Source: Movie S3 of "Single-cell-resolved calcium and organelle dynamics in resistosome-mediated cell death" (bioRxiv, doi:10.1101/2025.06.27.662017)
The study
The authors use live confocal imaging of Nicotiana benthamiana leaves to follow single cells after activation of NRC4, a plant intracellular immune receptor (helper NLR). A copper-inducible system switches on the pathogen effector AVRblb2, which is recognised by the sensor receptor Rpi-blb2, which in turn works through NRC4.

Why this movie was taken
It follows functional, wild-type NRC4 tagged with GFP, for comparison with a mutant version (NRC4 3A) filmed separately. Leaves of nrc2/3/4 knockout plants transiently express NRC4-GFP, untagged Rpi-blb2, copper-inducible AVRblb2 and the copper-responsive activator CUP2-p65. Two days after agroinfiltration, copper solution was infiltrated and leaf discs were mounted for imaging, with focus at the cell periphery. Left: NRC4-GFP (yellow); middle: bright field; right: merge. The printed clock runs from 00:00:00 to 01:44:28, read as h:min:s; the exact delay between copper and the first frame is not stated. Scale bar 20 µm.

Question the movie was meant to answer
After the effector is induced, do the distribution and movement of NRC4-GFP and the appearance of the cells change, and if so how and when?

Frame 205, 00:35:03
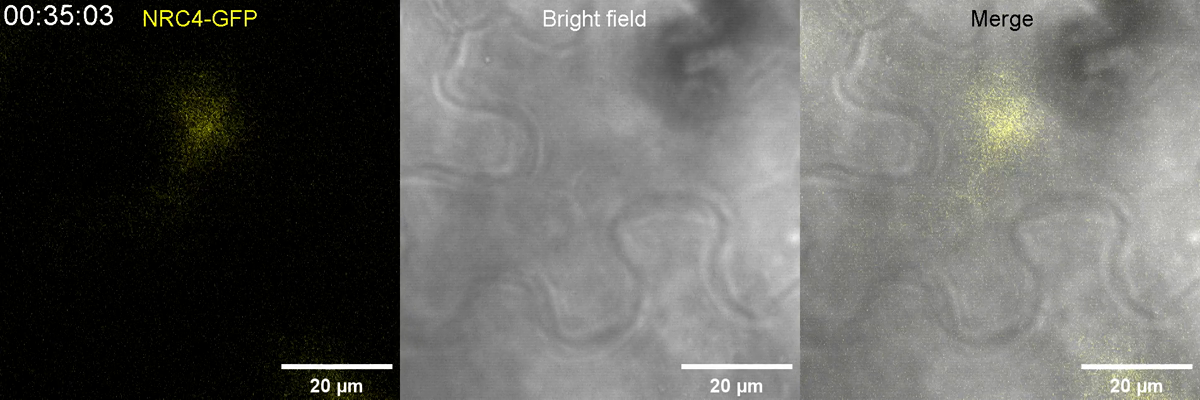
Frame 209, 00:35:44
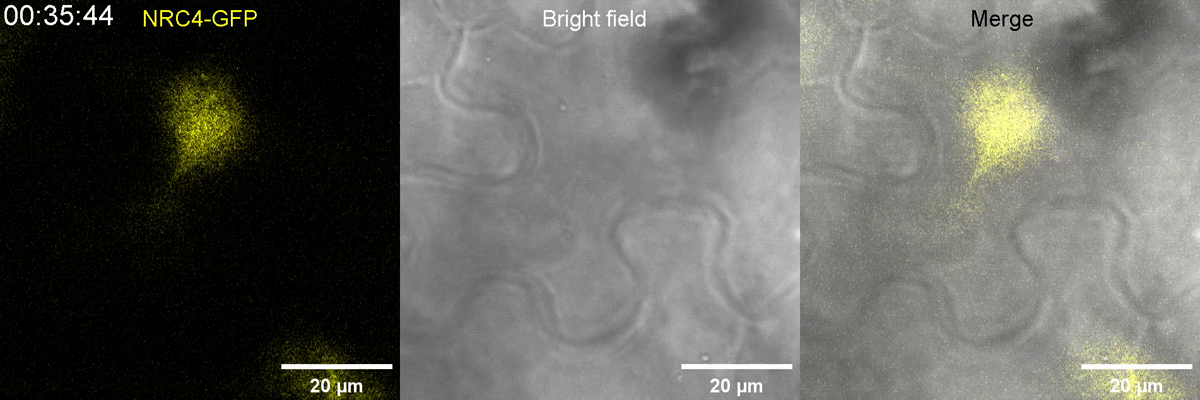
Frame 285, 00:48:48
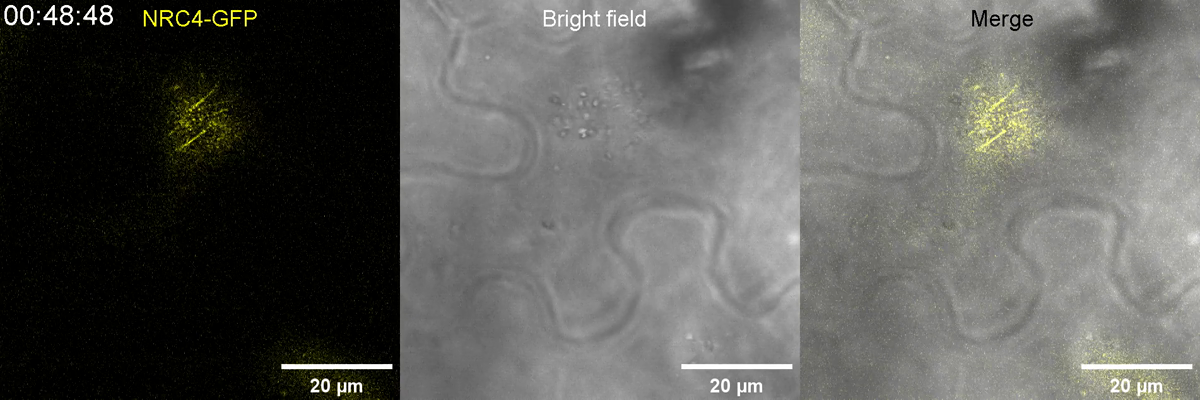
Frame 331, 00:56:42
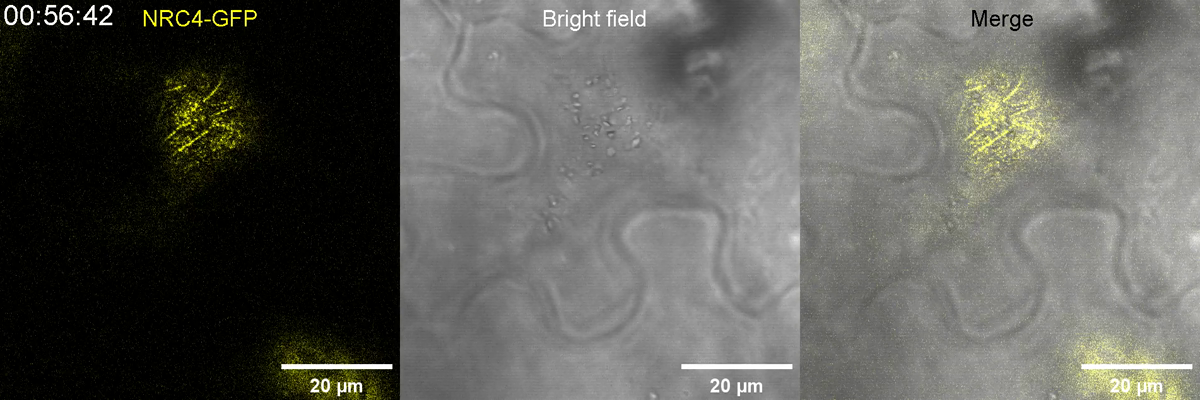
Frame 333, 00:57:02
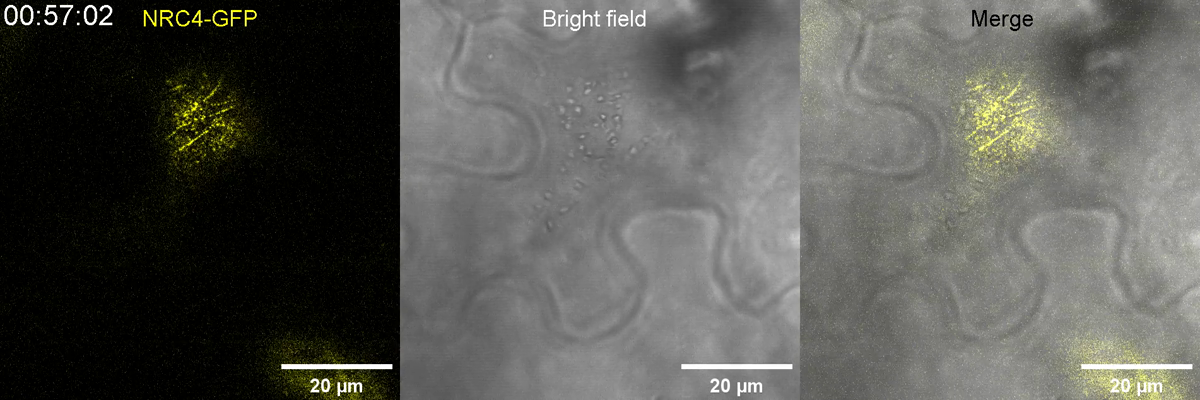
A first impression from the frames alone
NRC4 assembles into long, roughly parallel, position-stable filaments as well as puncta. Seen: between about 40.5 and 42 min diffuse NRC4-GFP gives way to straight or gently curved filaments 6-7 µm long. Most share one slant, some are beaded, and they hold position while granules move past. Known: activated NRC helpers are usually described as membrane-associated puncta. Inference: the near-parallel, static array looks more like decoration of cortical microtubules, or of ER-plasma membrane contacts lined up on them, than of mobile actin bundles or free membrane clusters. Some filaments could instead be self-assembled NRC4 polymers or an overexpression effect. The background does not mention filaments.

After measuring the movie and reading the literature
Immune receptor lines up along former microtubule tracks
About 42 minutes into the recording, an activated plant immune receptor abruptly gathers into fixed, similarly slanted lines as well as dots in one cell; in two companion movies most of the lines measured lie where microtubules had been, and the paper already reports both facts.

When NRC4 is switched on in this leaf cell, the protein stops flowing with the cytoplasm and condenses into dots and lines. What holds the lines in place cannot be tested in Movie S3: it has no cytoskeletal label, and no drug-treated or effector-free movie was available.

The lines themselves are real, in this one cell. They appear at about frames 241-245; along the two longest, signal jumps between frames 243 and 245, near 42 min. Two of three measured are 6-7 µm long, the third 4.3 µm. Before onset the patch has no stable grain (coherence 0.08); afterwards it has one (0.36), with the axis fixed at 37±2 degrees. The pattern holds for some 20 min apart from a shared drift of at most 0.7 µm. Whether granules move past was not tracked.

All 4 other wild-type movies opened (S4, S11, S12, S13) show such lines; the 1 mutant NRC4 3A movie (S1) makes puncta without an oriented array.

Two movies label microtubules. In S13, 10 of 12 elongated NRC4 ridges lie on the microtubules seen just before MAP4 signal was lost, against 1.2±1.0 for shifted maps; in S12, 3 of 4. Of the S13 ridges that are new and persist, 8 of 9 do. Bleed-through would have fallen with MAP4; instead the NRC4 imprint more than tripled. Against this, S12 is mostly puncta, and its overall match is weaker after activation (0.26) than before (0.42).

Actin cannot be dismissed. In S11, 6 to 8 of 13 NRC4 ridges overlap LifeAct, well above chance. Ten of those 13 predate activation, as cytoplasmic strands would; of the 3 new, persistent ones, 0 or 1 lie on earlier actin and 2 on actin at the time. Three is a small number. The ER was judged only from Fig. 6A.

So the reader's guess of cortical microtubules is favoured but not proven for the S3 cell, and it needs one change: the labelled microtubules are largely gone when the lines are bright. A surviving lattice without MAP4, a membrane footprint, and a polymer seeded on the track are not separated. Overexpression from the 35S promoter may contribute.

None of this is a new finding. The preprint describes abrupt, immobile puncta and filaments in this movie (Fig. 2B, S2B, S3A) and says NRC4 filaments arose where microtubules had been (Fig. S9D). Earlier papers opened describe puncta. This check adds counts with shifted controls. Interest is low because the authors already saw it.

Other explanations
1. Actin: about 17% as the main template. For: in S11, 6 of 13 NRC4 ridges lie at least half on LifeAct of frames 41-50 and 8 of 13 on frames 54-57, above shifted maps (0.5±0.7 and 0.4±0.6, maxima 3 and 2); NRC4-actin correlation stays above shifted maps throughout. Against: 10 of the 13 were already there before activation, as expected of cytoplasm along strands; of the 3 new and persistent ridges, 0 lie on LifeAct 41-50, 1 on 54-57 and 2 on LifeAct at the same time. Three is too few to exclude actin. The match falls with time (0.60 to 0.25).
2. ER or ER-plasma membrane contacts: about 10%, not measured. Fig. 6A shows ER breaking into dots as puncta appear; contacts aligned on microtubules remain compatible.
3. Self-assembled NRC4 polymer with no template: about 6%. The former microtubule layout predicts the S13 ridges above shifted controls; a polymer seeded on that template is not excluded.
4. Overexpression or tag effect as contributor: not excluded (35S promoter). 1 of 1 NRC4 3A movie has coherence only 0.01-0.09, but its expression was not matched, and a simple elongated-ridge count did give 1-7 hits on its puncta.
5. Noise, strands, drift or splice: under 2% for Movie S3.

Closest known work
Nearest: the source preprint 10.1101/2025.06.27.662017 (opened): same observation, same cell, same microtubule lead. Left as new: only counts with shifted controls.
PMC9975940 (opened for 'puncta', 'filament'): activated NRC2 EEE forms membrane-associated puncta; differs in helper and mutant; no NRC filament in the passages returned.
PMC10410763 (opened): NRG1.1 puncta at the plasma membrane, cites NRC4 puncta; no filaments or microtubules in the passages returned.
PMC9975942 (opened): cites NRC4 L9E punctate structures.
PMC11540030 (opened for 'filament') and PMC11467418 (opened for 'filament', 'microtubule'): no match.
PMC8632924 (abstract only): microtubules and membrane in grapevine defence.

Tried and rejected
First actin correlation was invalid because the mask included the burned-in scale bar; repeated without it.
My first reading that thin lines mostly lie off actin was from an overlay by eye; counts showed 6-8 of 13 ridges overlapping actin, so it was narrowed to the new, persistent ridges and the probability lowered.
Automatic filament placement in a check picked poor segments; redone with hand-set endpoints.
Counting elongated ridges failed as a control in Movies S3 and S1: hits on puncta and early noise. The ridge counts in S11-S13 use a different threshold and are judged against shifted maps.
Tip growth: looked for, not seen at about 20 s sampling.
Seven literature searches gave no separate paper reporting activated-NRC filaments; titles and abstracts only.

